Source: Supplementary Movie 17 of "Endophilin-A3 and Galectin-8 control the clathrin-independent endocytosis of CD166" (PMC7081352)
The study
The authors study how human cancer cells take up the cell surface adhesion protein CD166 (ALCAM), what part the membrane-curving protein endophilin-A3 (endoA3) may play, and whether this bears on cell adhesion and migration.

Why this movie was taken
It is one of a set of wound-healing (gap closure) assays in different cell lines. The cells are LB33-MEL, a human melanoma line that has CD166 but does not make endoA3 itself. Left panel, "WT": unmodified cells. Right panel, "+ EndoA3": cells stably expressing endoA3 tagged with GFP. Cells were grown to confluency in the compartments of a silicone insert; removing the insert leaves a cell-free gap, and filming follows. Imaging is bright-field with a 10× objective, at 37 °C and 5% CO2; grey levels show cell outlines only and no fluorescence is displayed. One frame every 10 min; the printed clock (hours:minutes) runs from 00:00 to 49:50. Scale bar 100 µm.

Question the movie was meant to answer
Does expressing endoA3 in cells that normally lack it change how the gap closes over time, and if so, how?

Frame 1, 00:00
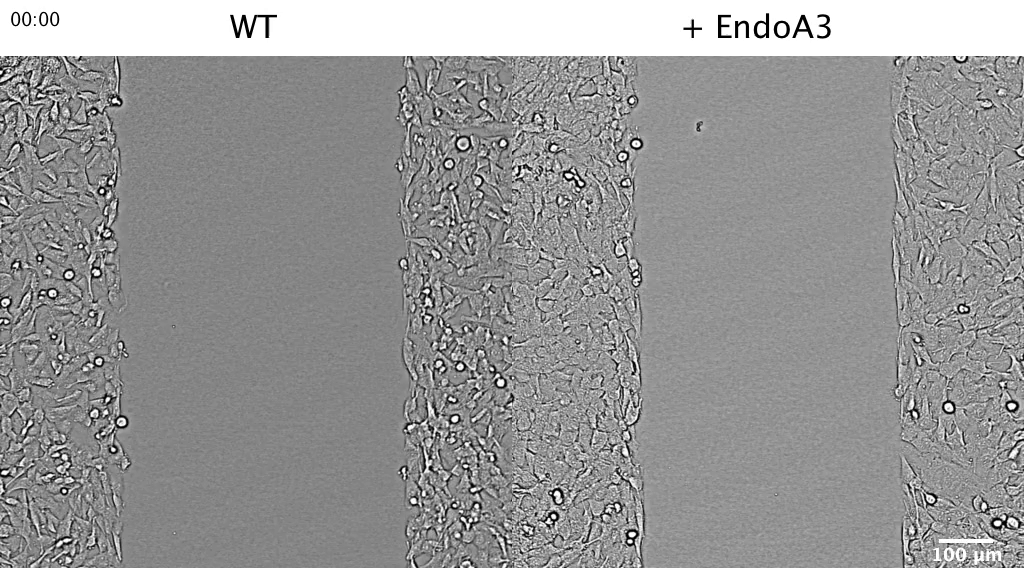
Two melanoma cell sheets have just lost the silicone walls that confined them, and they now face bare substrate about 500 µm wide, slightly narrower in the endoA3 panel. Melanoma cells normally invade such space by extending actin-driven protrusions, gripping the substrate through integrins and pulling forward, while cell-cell adhesion sets how far they move as a sheet or as individuals. CD166 contributes to that adhesion by binding CD166 on neighbouring cells. How much of it sits at the surface depends partly on endocytosis, and endophilins, through their curved BAR domains, are known to bend membrane during uptake. Adding endoA3 to cells that lack it therefore tests whether changing CD166 handling, probably by speeding its removal, alters migration. CD166 itself is not visible here.

Migration has not begun. The margins are still straight, many edge cells lie stretched along the former wall, and no cell has advanced into either gap. The populations already differ: WT cells are mostly spindle-shaped or angular with bare patches between them and many rounded cells, which could be dividing, dying or loosely attached, whereas endoA3 cells form a flatter, more continuous layer. That could reflect stronger cohesion or simply denser seeding, so starting density and gap width must be weighed when comparing closure.

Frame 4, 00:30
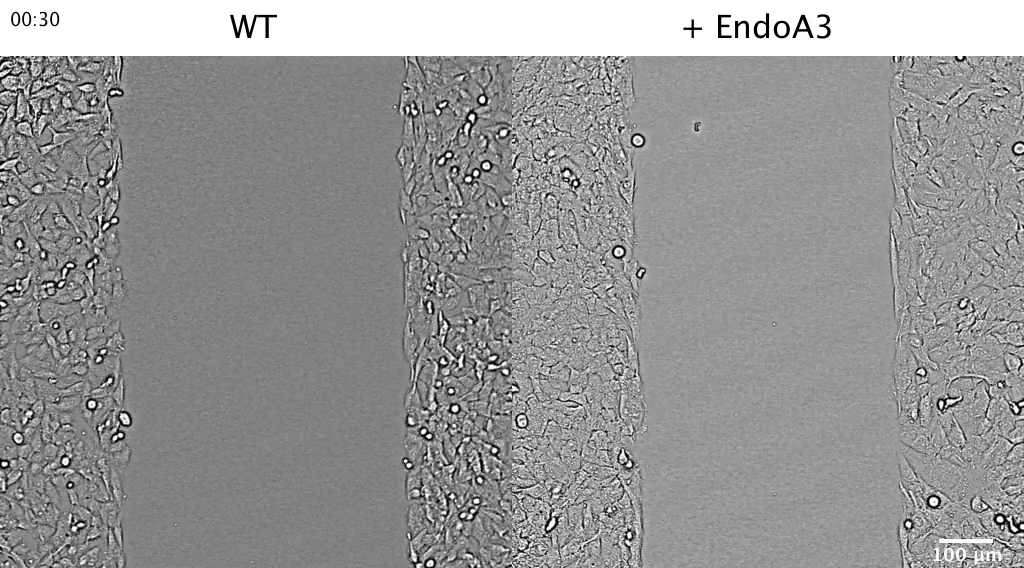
The cells are still recovering and spreading rather than migrating. Both sheets' margins stay essentially where they were, with edge cells still lying along the former wall, so neither gap has measurably narrowed. Cells usually need time to build forward lamellipodia and new integrin adhesions after barrier removal, so half an hour says little about an endoA3 effect.

Behind the margins, the WT cells flatten and cover some of the bare patches, making the sheet look more continuous. This weakens the case for reading its initial patchiness as a fixed lack of cohesion. At least one large rounded WT cell becomes a two-lobed doublet within 10 min, and a neighbour follows, which fits cytokinesis; some rounded cells are therefore probably mitotic. Proliferation can thus add to later closure alongside movement. In the endoA3 panel, several rounded cells along the margin disappear from view, probably by respreading or floating off, while a few others remain round.

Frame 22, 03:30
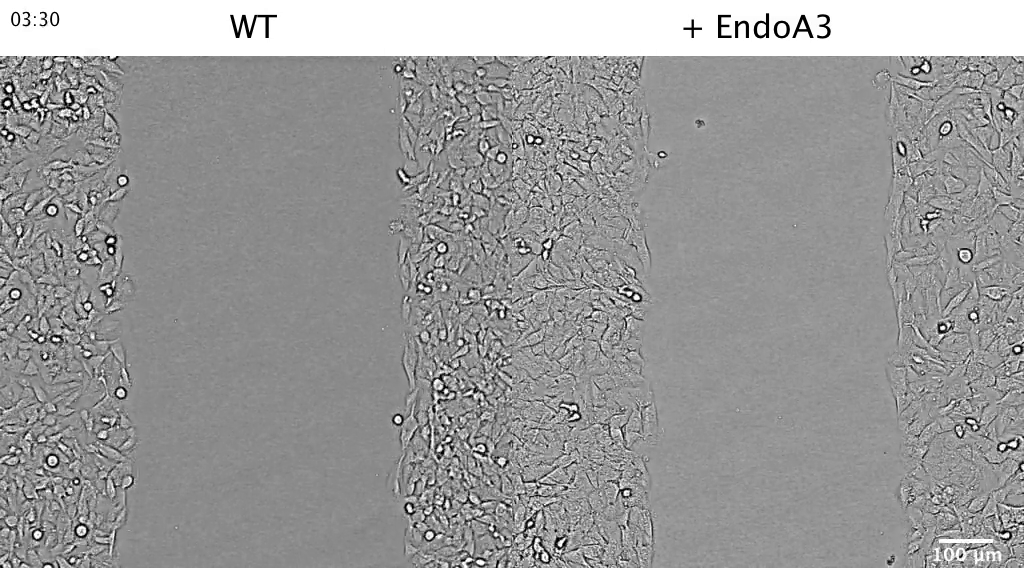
Both melanoma sheets are moving from recovery to the first, slow stage of spreading into the gap. Over three hours the margins become scalloped as individual edge cells push broad, thin protrusions onto bare substrate, probably actin-driven lamellipodia anchoring through new integrin adhesions. Many other edge cells still lie along the former wall, and none has broken away to migrate alone. Net advance is at most about 10-20 µm, perhaps clearest on one endoA3 margin, too little and too uneven to assign to endoA3.

Division continues in both lines, including at the front. A round WT cell at the margin at 02:30 is a doublet by 03:00 and remains paired at 03:30; an endoA3 edge cell similarly goes from round to a pair between 03:00 and 03:30. Rounded cells therefore turn over rather than persist, supporting mitosis for some of them. Because a dividing edge cell withdraws its protrusions, division may briefly hold back the front locally while adding cells to it.

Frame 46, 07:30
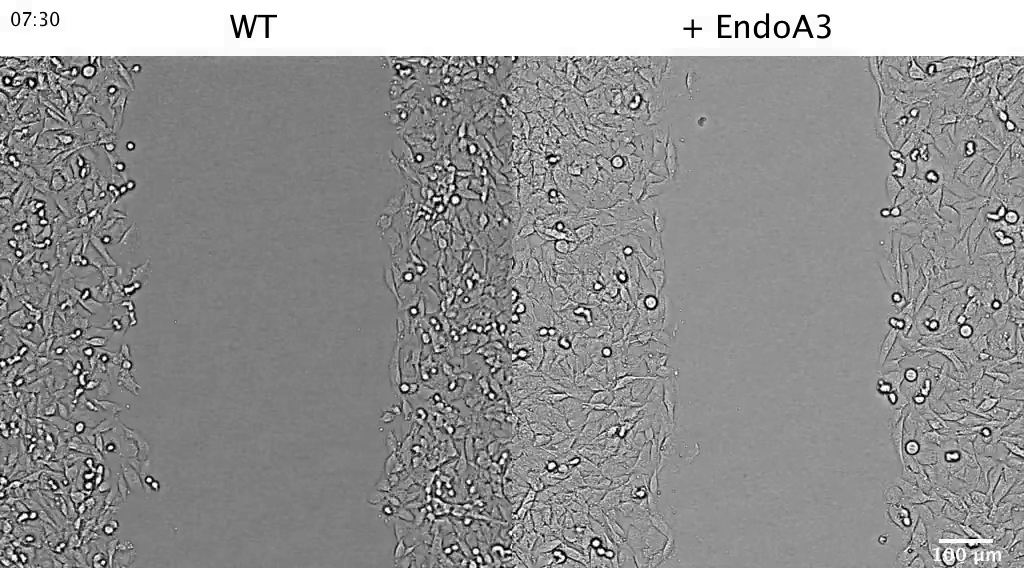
Both melanoma sheets have now moved from spreading to net advance, and the endoA3 sheet has gained slightly more ground. Its gap narrows by roughly 50 µm over four hours, against about 33 µm for WT. The difference comes from one endoA3 margin, which advances about 35 µm while the opposite one gains only about 10-15 µm; the two WT margins advance roughly equally, by 10-20 µm each. That is an early hint of faster closure, not yet proof, since the margins are uneven and the starting layers differed.

The fronts also advance differently. WT edge cells turn from lying along the former wall to pointing into the gap, and the margin breaks into lobes with indentations between them, suggesting loosely coordinated movement. The endoA3 margin advances as a flatter, more continuous band, although a few cells edge slightly ahead. Whether altered CD166 uptake causes this cannot be seen here.

Division continues at both fronts. A WT edge cell round at 03:30 is a doublet by 04:10 and is respreading by 04:50; another at the tip of a lobe goes from round to paired by 07:30. Rounded and paired cells are numerous in both lines, so proliferation still contributes to crowding behind the fronts.

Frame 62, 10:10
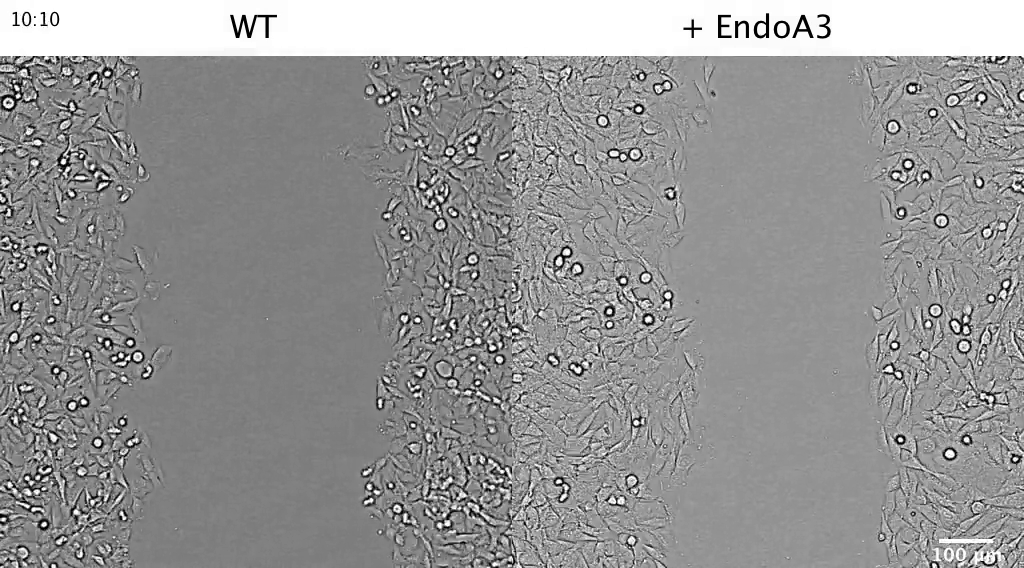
Both sheets keep advancing, and the difference in pace remains small: over 2 h 40 min the endoA3 gap narrows by roughly 40-50 µm and the WT gap by about 37 µm. With margins this uneven, that supports faster endoA3 closure only weakly. The endoA3 advance still comes mainly from one margin, which gains about 30-35 µm while the opposite one gains only about 11 µm. That slower endoA3 margin does not outpace either WT margin, so a local feature such as tighter packing behind the faster margin could contribute as well as endoA3 itself.

The style of movement separates the lines more clearly. Some WT cells behave as leaders: one very thin, flat cell or protrusion extends well ahead of the sheet, and another spread cell pushes out from the opposite margin. Behind them, WT cells remain clumped beside bare patches, so advance probably relies on local protrusion with loose coupling. EndoA3 cells stay flat and closely packed up to the edge, although cells there point in varied directions.

At the endoA3 front, a large round cell at 08:20 is a doublet by 08:50 and still paired at 10:10, fitting division with slow respreading. Opposite, most rounded cells have left the margin, where spread cells now form the front.

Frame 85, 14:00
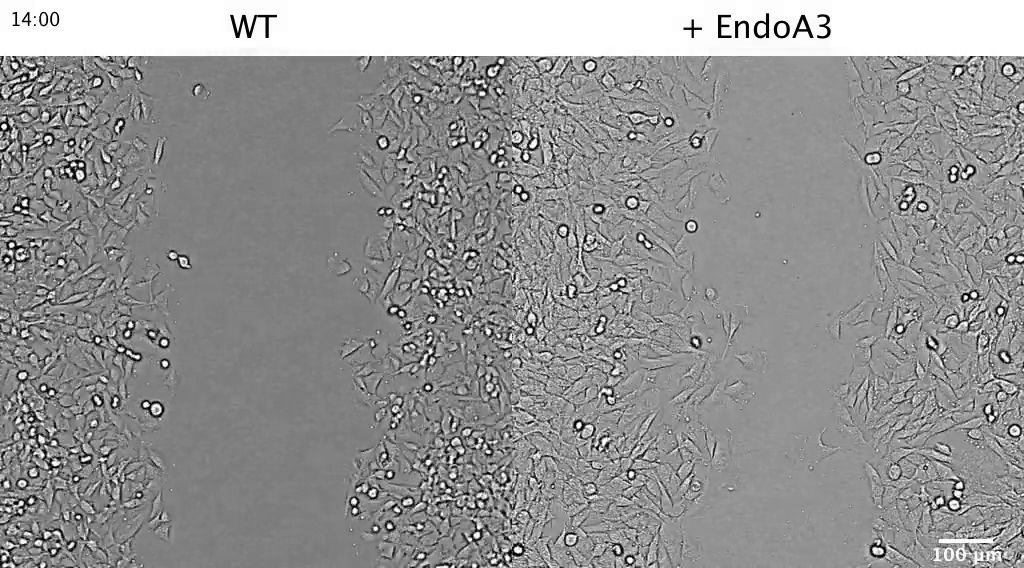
Both melanoma sheets advance steadily, and the endoA3 lead grows only modestly: its gap narrows by roughly 80 µm in nearly four hours, against about 60 µm for WT. Because the margins are irregular, this still supports faster endoA3 closure only weakly.

The endoA3 front is no longer the continuous band described earlier. Flat, fan-shaped cells spread from one margin into a broad bulge with bare substrate between them, and a slender cell reaches out opposite, leaving the gap there much narrower than elsewhere. These leaders probably pull themselves forward with lamellipodia while keeping only loose contacts. Weaker CD166 adhesion after uptake could favour this, but WT cells also lead, so loose coupling is not specific to endoA3.

Cells divide even at the leading edge. A WT cell round just ahead of the margin at 13:20 is a doublet by 14:00; an endoA3 edge cell round at 12:00 is paired by 12:40. Proliferation therefore still contributes to closure in both lines.

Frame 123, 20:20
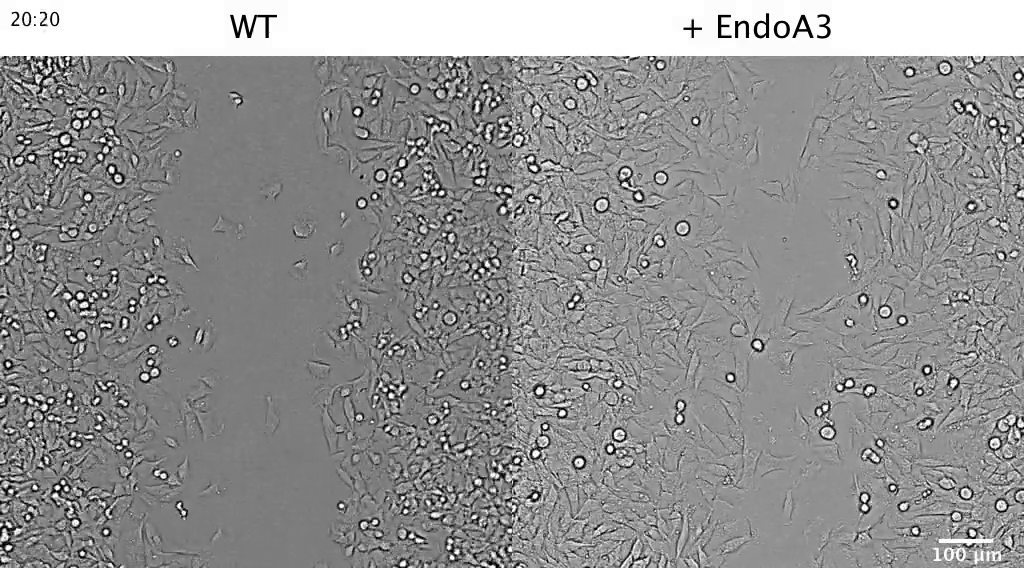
The endoA3 sheet now closes its gap more clearly ahead of WT. In just over six hours its gap narrows by roughly 110-130 µm, against about 95-100 µm for WT, more than its slightly narrower start explains. One endoA3 margin still does most of this, advancing about twice as far as the opposite one, which moves no faster than WT margins do; a local density effect therefore cannot be excluded. The broad endoA3 bulge, joined by cells reaching from the opposite margin, has almost bridged the gap midway, while open substrate remains on either side of it.

Both lines now release single cells onto bare substrate, WT more of them. A WT doublet just beyond the margin at 14:00 probably supplies some, since small cells move into the gap from there. Another isolated WT cell rounds up by 18:10 and appears as a spreading pair by 19:20, fitting division outside the sheet. EndoA3 cells scatter too: roughly three to seven sit apart from the sheets between 14:00 and 18:30, against up to about ten in WT, and the advancing margins soon reach most of them. In endoA3 the stray cells therefore serve mainly as part of the coming bridge, whereas the wider WT gap leaves them alone for longer. Quicker closure need not mean more dispersal; more effective spreading or renewed contacts could explain it, and any CD166 role remains inferred.

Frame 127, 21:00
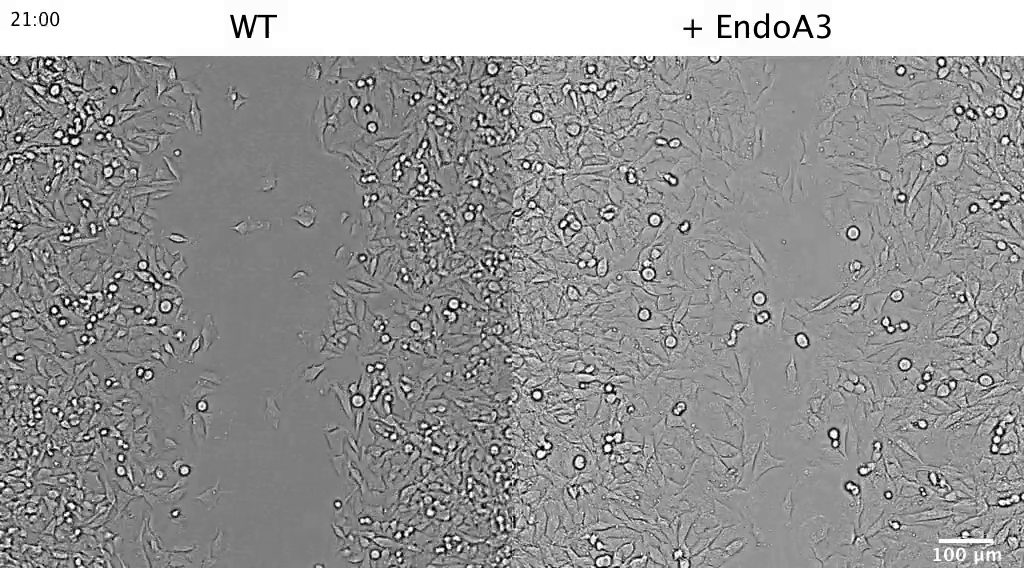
Both sheets creep forward at about their previous pace in these 40 minutes, WT by roughly 15 µm and endoA3 by roughly 10-15 µm, while the foremost endoA3 cells at the near-bridge divide. A rounded endoA3 cell there becomes a doublet by 20:30. A neighbour stays round until about 20:40 and is paired by 21:00, and a flat cell just ahead rounds up by 20:40 and begins to elongate at 21:00, probably entering cytokinesis. Rounding for mitosis is known to dismantle most adhesions and withdraw lamellipodia, so these leaders briefly give up traction. The near-bridge does not stall, however: its narrowest bare stretch shrinks from about 50 to 25 µm, as flat neighbours and an elongated cell from the opposite margin keep reaching in.

A flat WT cell at the front also rounds up at 20:40, but it is elongating again by 21:00 without having divided, so not every rounding is mitosis. The isolated WT cells remain motile. One shifts roughly 35-40 µm as it elongates and approaches another, and a compact cell respreads several protrusions. Their differing directions suggest exploratory migration rather than coordinated closure. The endoA3 lead is unchanged, and this short interval adds no evidence about CD166.

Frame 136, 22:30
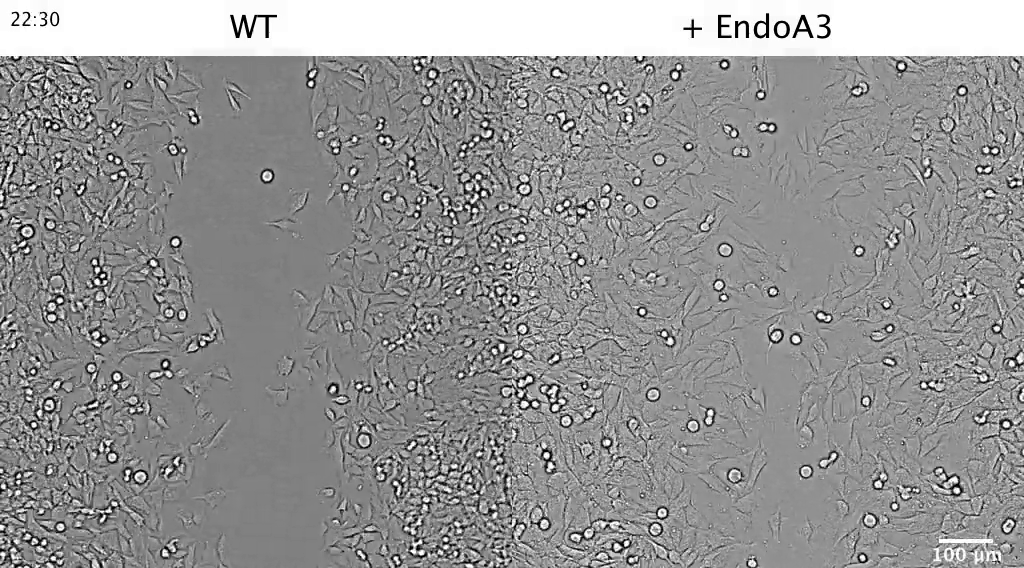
Mitosis and migration alternate in both lines, yet neither front stops. Over 90 minutes the WT gap narrows by about 30 µm, somewhat more than the endoA3 gap (about 10-20 µm), so the endoA3 lead does not grow here. The main event is at the endoA3 near-bridge, where cells from the two sides first touch: processes from opposing flat cells converge at about 22:00 and meet across the substrate by 22:30. Rounded cells and doublets sit beside that contact, one trailing thin processes that are probably retraction fibres or early respreading, so the junction is still weakly built, but flat neighbours make it while the dividing cells stay round.

The isolated WT cells show the switch between dividing and moving best. One, flat until 21:40, is round by 22:00 and still undivided at 22:30, fitting mitotic entry. Another migrates roughly 70 µm to lie against a spread neighbour, so WT cells can regain contact after dispersing. The compact respreading cell noted earlier now resolves into two spindles, so it was probably a daughter pair. At the WT margin, a cell round shortly before is paired by 22:00. CD166's role remains untested.

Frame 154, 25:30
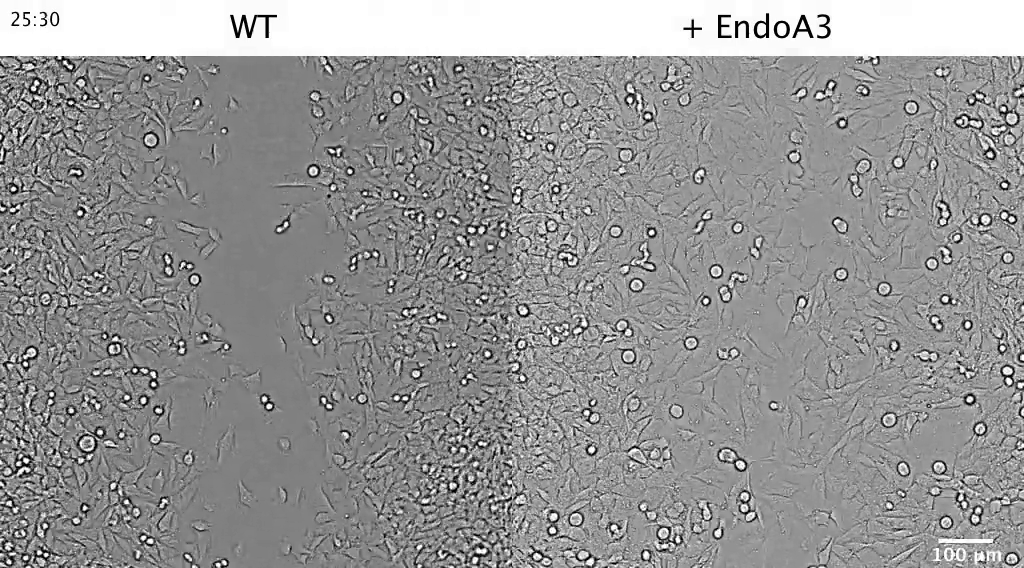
The endoA3 cells turn their first weak contact into a broader connection, and leaders that had rounded for division respread into it. The cluster of rounded cells there passes through pairs, persists to about 24:30 and has largely given way to flat cells by 25:30, when slender cells from opposite margins overlap across the midgap. This fits daughters rebuilding integrin adhesions and lamellipodia. Bare substrate remains as narrowing pockets on either side of the bridge, equal to roughly 50-100 µm of width if averaged along the gap.

The WT gap narrows by only about 35-40 µm and remains an open channel roughly 180 µm wide, with mostly separate cells inside it. The round isolated WT cell divides at about 22:40, when it becomes two joined, angular cells, and its daughters stay small and compact afterwards. Another, lower in the gap, is round at 23:30 and a doublet by 24:00, and its daughters are still compact at 25:30. Division therefore adds cells within the gap, but slow respreading delays their contribution.

The endoA3 lead is now clearer. Because WT cells also divide at the front, division alone is an unlikely explanation, but division rates were not measured and CD166 is unseen.

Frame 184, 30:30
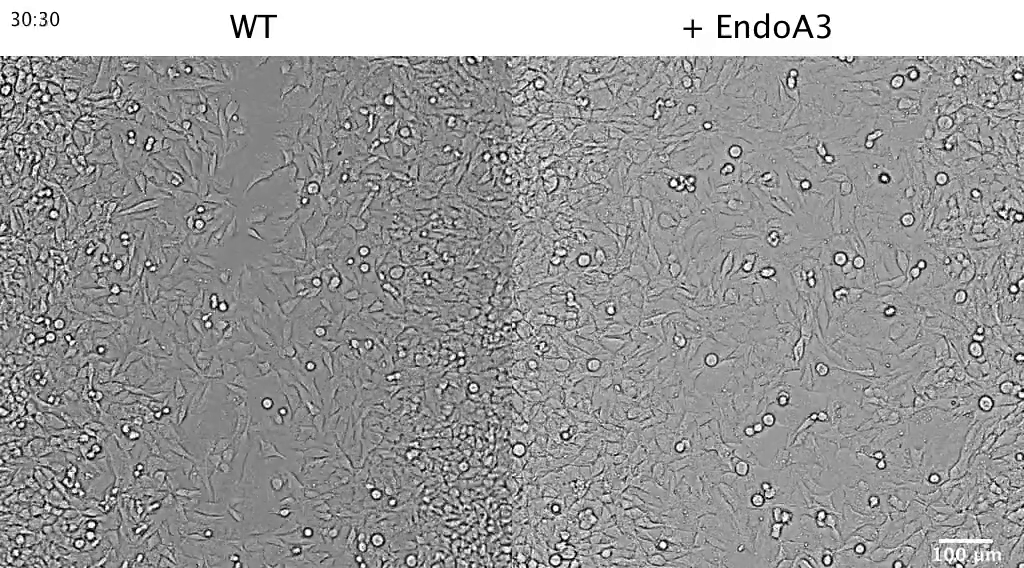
The WT sheet now makes its first connections across the gap, about seven hours after opposing endoA3 cells first touched. Its open channel, roughly 180 µm wide at 25:30, is crossed at midheight by spindle and fan-shaped cells between about 29:20 and 29:40. At 30:30 it survives as an upper channel, roughly 80-100 µm wide near the top, and a smaller lower pocket. WT closure also quickens, to about 25 µm per hour of averaged width against 12-15 before. The isolated WT cells apparently serve as stepping stones: the compact pair in the upper gap regains processes by 26:20 and is largely flat by 27:10, while the sheet advances to join other scattered cells. Each join removes bare ground from both sides at once, which probably explains the faster pace. Dispersal therefore delays rather than prevents a continuous layer, and may speed its last stage.

The endoA3 cells are mainly filling in. Flat cells extend across most of the former gap, leaving small bare pockets, with rounded and paired cells still among them. EndoA3 cells remain ahead, but in area covered the lead has become small, because their scattered pockets fill slowly. Their thin, sparse coverage suggests that spreading contributed to the early bridge, although CD166 uptake is unseen.

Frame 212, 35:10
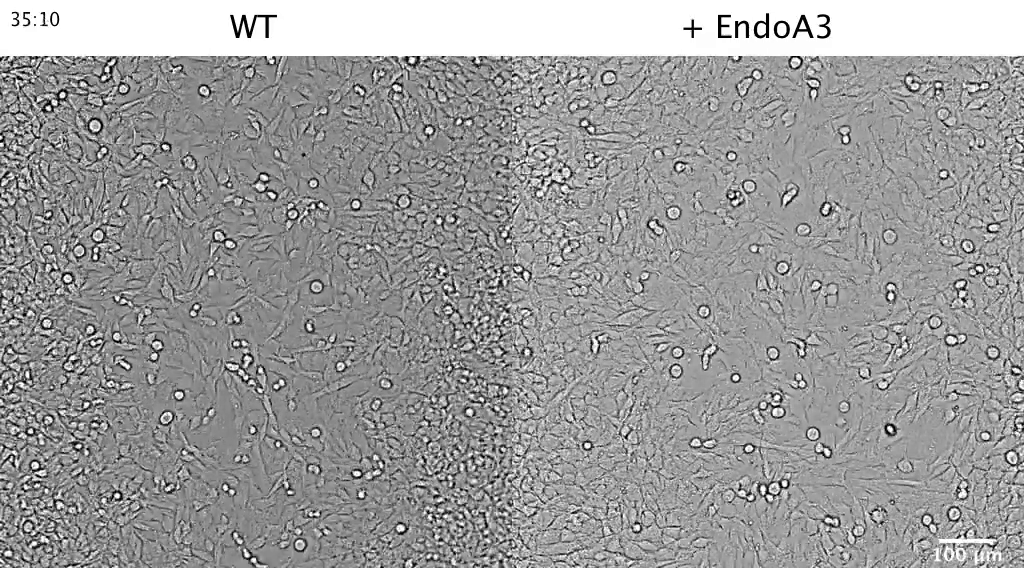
The WT sheet now completes most of its closure and catches up with endoA3, so both lines end with a thin layer across the former gap. The upper WT channel, about 80-100 µm wide at 30:30, narrows as spindle-shaped cells extend from both sides. By about 34:20 it and the lower pocket are largely covered, leaving only small, ill-defined bare areas. The last stretch goes quickly, probably because cells need only spread a short distance before meeting opposing neighbours.

The endoA3 cells bridged far earlier but do not finish much earlier: small smooth pockets still lie among them at 30:30 and fill slowly, and one sparse area behind a former margin persists at 35:10, when WT shows hardly more bare ground. Their head start thus lies in crossing the gap rather than in sealing it, probably because few, widely spread cells leave holes that only later arrivals can fill. In both lines the centre stays flatter and thinner than the crowded flanks, so bridging precedes any evening out of density.

Rounded cells and doublets remain common throughout, so meeting neighbours has not visibly stopped division. Not every round cell is mitotic, however: a small, dense endoA3 cell stays round and undivided for over two hours, and may be dying or loosely attached.

